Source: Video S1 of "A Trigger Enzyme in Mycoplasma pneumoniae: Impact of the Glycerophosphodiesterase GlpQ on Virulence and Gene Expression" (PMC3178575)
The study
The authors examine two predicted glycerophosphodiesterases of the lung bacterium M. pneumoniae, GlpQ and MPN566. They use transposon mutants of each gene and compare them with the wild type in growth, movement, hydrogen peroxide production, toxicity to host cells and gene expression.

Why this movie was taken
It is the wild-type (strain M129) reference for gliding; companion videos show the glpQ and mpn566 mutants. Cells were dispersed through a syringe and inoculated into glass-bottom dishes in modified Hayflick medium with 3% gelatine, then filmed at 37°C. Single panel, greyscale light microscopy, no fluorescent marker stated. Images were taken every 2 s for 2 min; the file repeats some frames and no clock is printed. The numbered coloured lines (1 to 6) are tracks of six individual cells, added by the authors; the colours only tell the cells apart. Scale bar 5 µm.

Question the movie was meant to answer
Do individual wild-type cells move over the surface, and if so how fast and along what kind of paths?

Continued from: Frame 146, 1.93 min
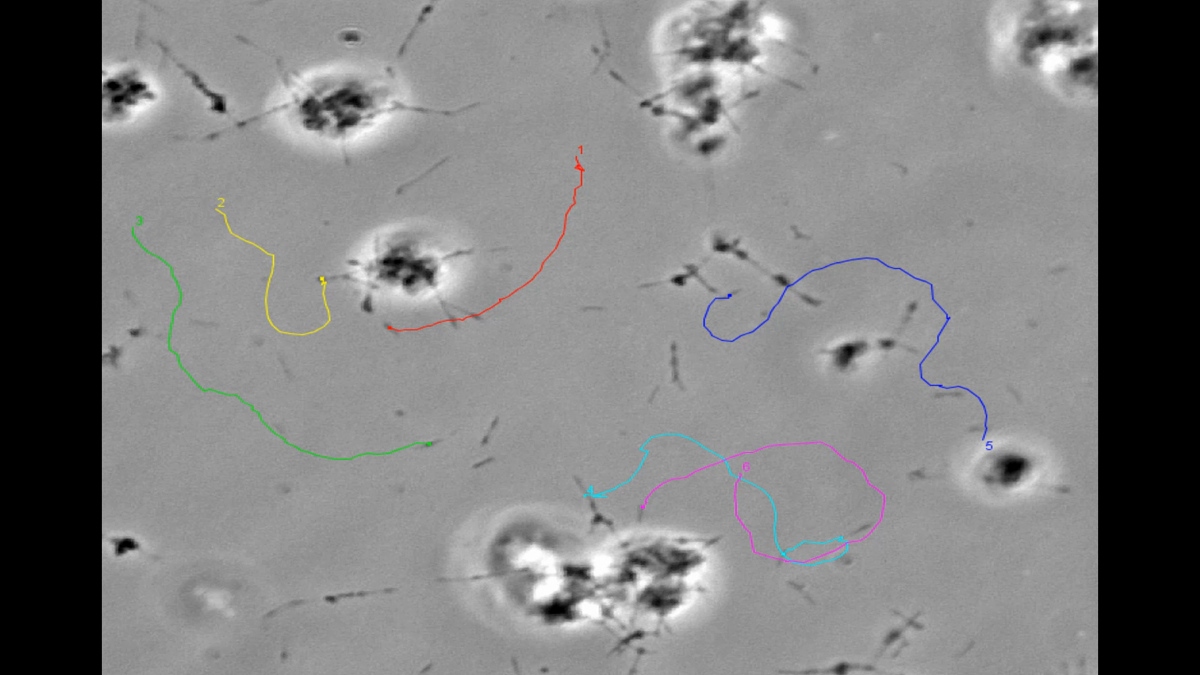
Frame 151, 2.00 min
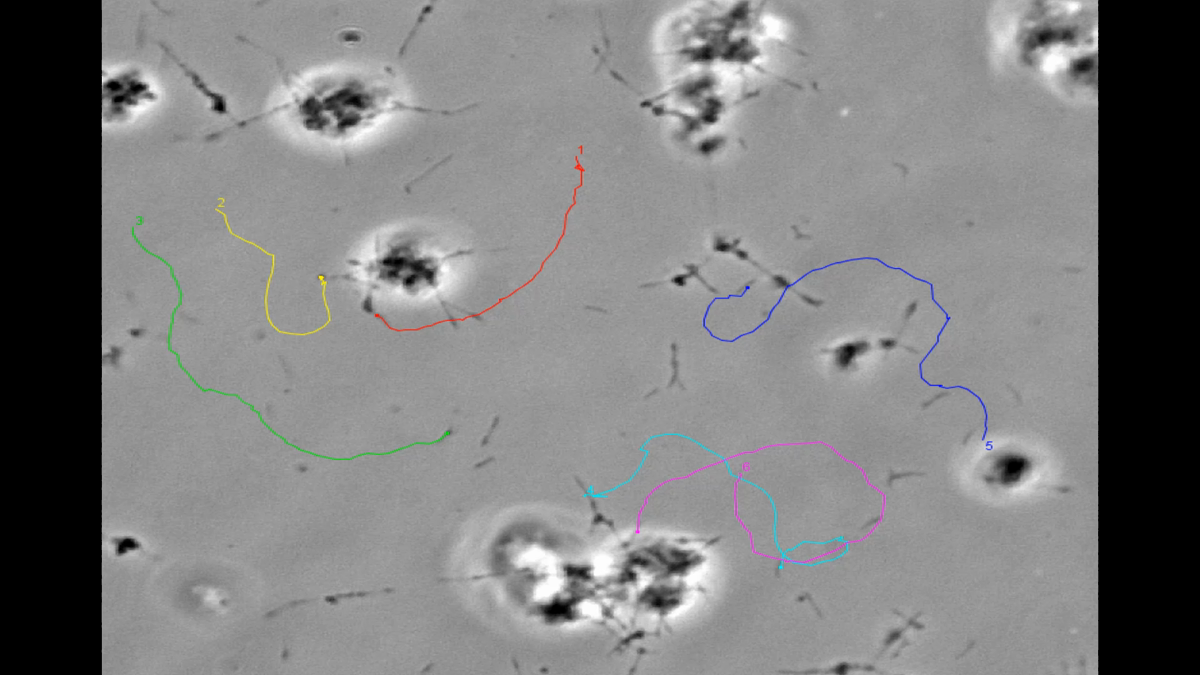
Wild-type gliding lasts to the end of filming, and in these final 4 s cells meet structures at different speeds. Cell 6, which had slowed, accelerates to roughly 0.45 µm/s as it reaches the large aggregate's rim, so nearness to clumped cells does not in itself weaken the pull. Cell 1 curves up to a dark body on the edge of its own aggregate at about 0.3 µm/s. Cell 5 closes on the chain at a similar pace, and cell 3 bends while advancing at about 0.35–0.4 µm/s. Whether any of these cells then binds lies beyond the movie. Cell 2 stays put, the only tracked cell that never restarted.

The rod now carrying track 4 does not continue along the earlier arc but veers across cell 6's old path, again without following it. The darker rod left at the turning point meanwhile glides on along cell 4's former heading, as expected if it is the real cell 4 resuming after a stall. Independent, intermittent gliding remains the wild-type baseline; speed differences in the mutants would have to exceed this cell-to-cell variation.

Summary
Wild-type *M. pneumoniae* glides as independent single cells. In other work, a polar attachment organelle binds surface glycans through P1 and leads the cell; this movie does not resolve the organelle. Four of the six tracked cells were clearly moving by 0.27 min. Cells 1 and 4 started slowly but were travelling along arcs by 0.53 min. Afterwards, cells alternated between runs and pauses on their own schedules. Cell 6 nearly stopped around 0.43–0.57 min, then looped and finally ran to the large aggregate by 2.00 min. Cell 5 paused at a stationary chain from 1.24 to 1.33 min, crossed it and turned back toward it. Cell 1 stalled in open space from about 1.05 to 1.25 min and restarted. Cell 2 stopped at the tip of an aggregate filament from about 0.91 min, lay in line with it and never resumed. Cell 3 kept advancing throughout. Untracked cells left, entered and apparently passed through clumps. Large aggregates stayed nearly in place, probably because their cells pull against one another.

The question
Yes: individual wild-type cells move over the surface. While running, they usually travel at 0.2–0.4 µm/s, briefly near 0.5. From the tracks, two-minute averages including pauses are about 0.3 µm/s for cells 3, 5 and 6, and 0.15–0.2 for cells 1 and 2. Cell 4 averaged about 0.3 µm/s up to 1.51 min; after that its track probably passed to a second cell. These values bracket the 0.33 µm/s mean reported for the same strain on serum-coated glass [PMC8498583]. Paths are curved, with sharp turns, loops and hairpins, and no shared heading. Frames at 0.53, 1.24, 1.77 and 2.00 min show this. The answer is clear for movement and path shape, but partial for speed, since six chosen cells cannot give a population average or moving fraction.

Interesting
1. A slender rod or pair, roughly 4–5 µm long, above the aggregate beside cell 2 hardly moves until about 1.0 min, then creeps outward along its own axis with its dark knob trailing. It covers about 3 µm by 2.00 min, over 2 µm of it in the last 30 s. It may be a dividing cell whose two organelles oppose each other until one dominates. The late speed-up is secure after allowing for slight drift; the cause is a guess. Labelling organelle proteins with a fluorescent fusion would test it.

2. Cell 5 crossed a chain, whereas cell 2 stayed end to end with a filament for over a minute. Grip may differ between cells or contacts. The contrast is clear, but cell 2's binding is unproven. Longer filming with soluble sialylated ligand or P1-blocking antibody could test it.

3. Cell 4 reversed its turning sense before 1.5 min and cell 6 left its loop, so steering may reflect changing organelle angle. Confidence is moderate, since the sample is small. High-resolution organelle imaging with curvature analysis of many cells would test it.

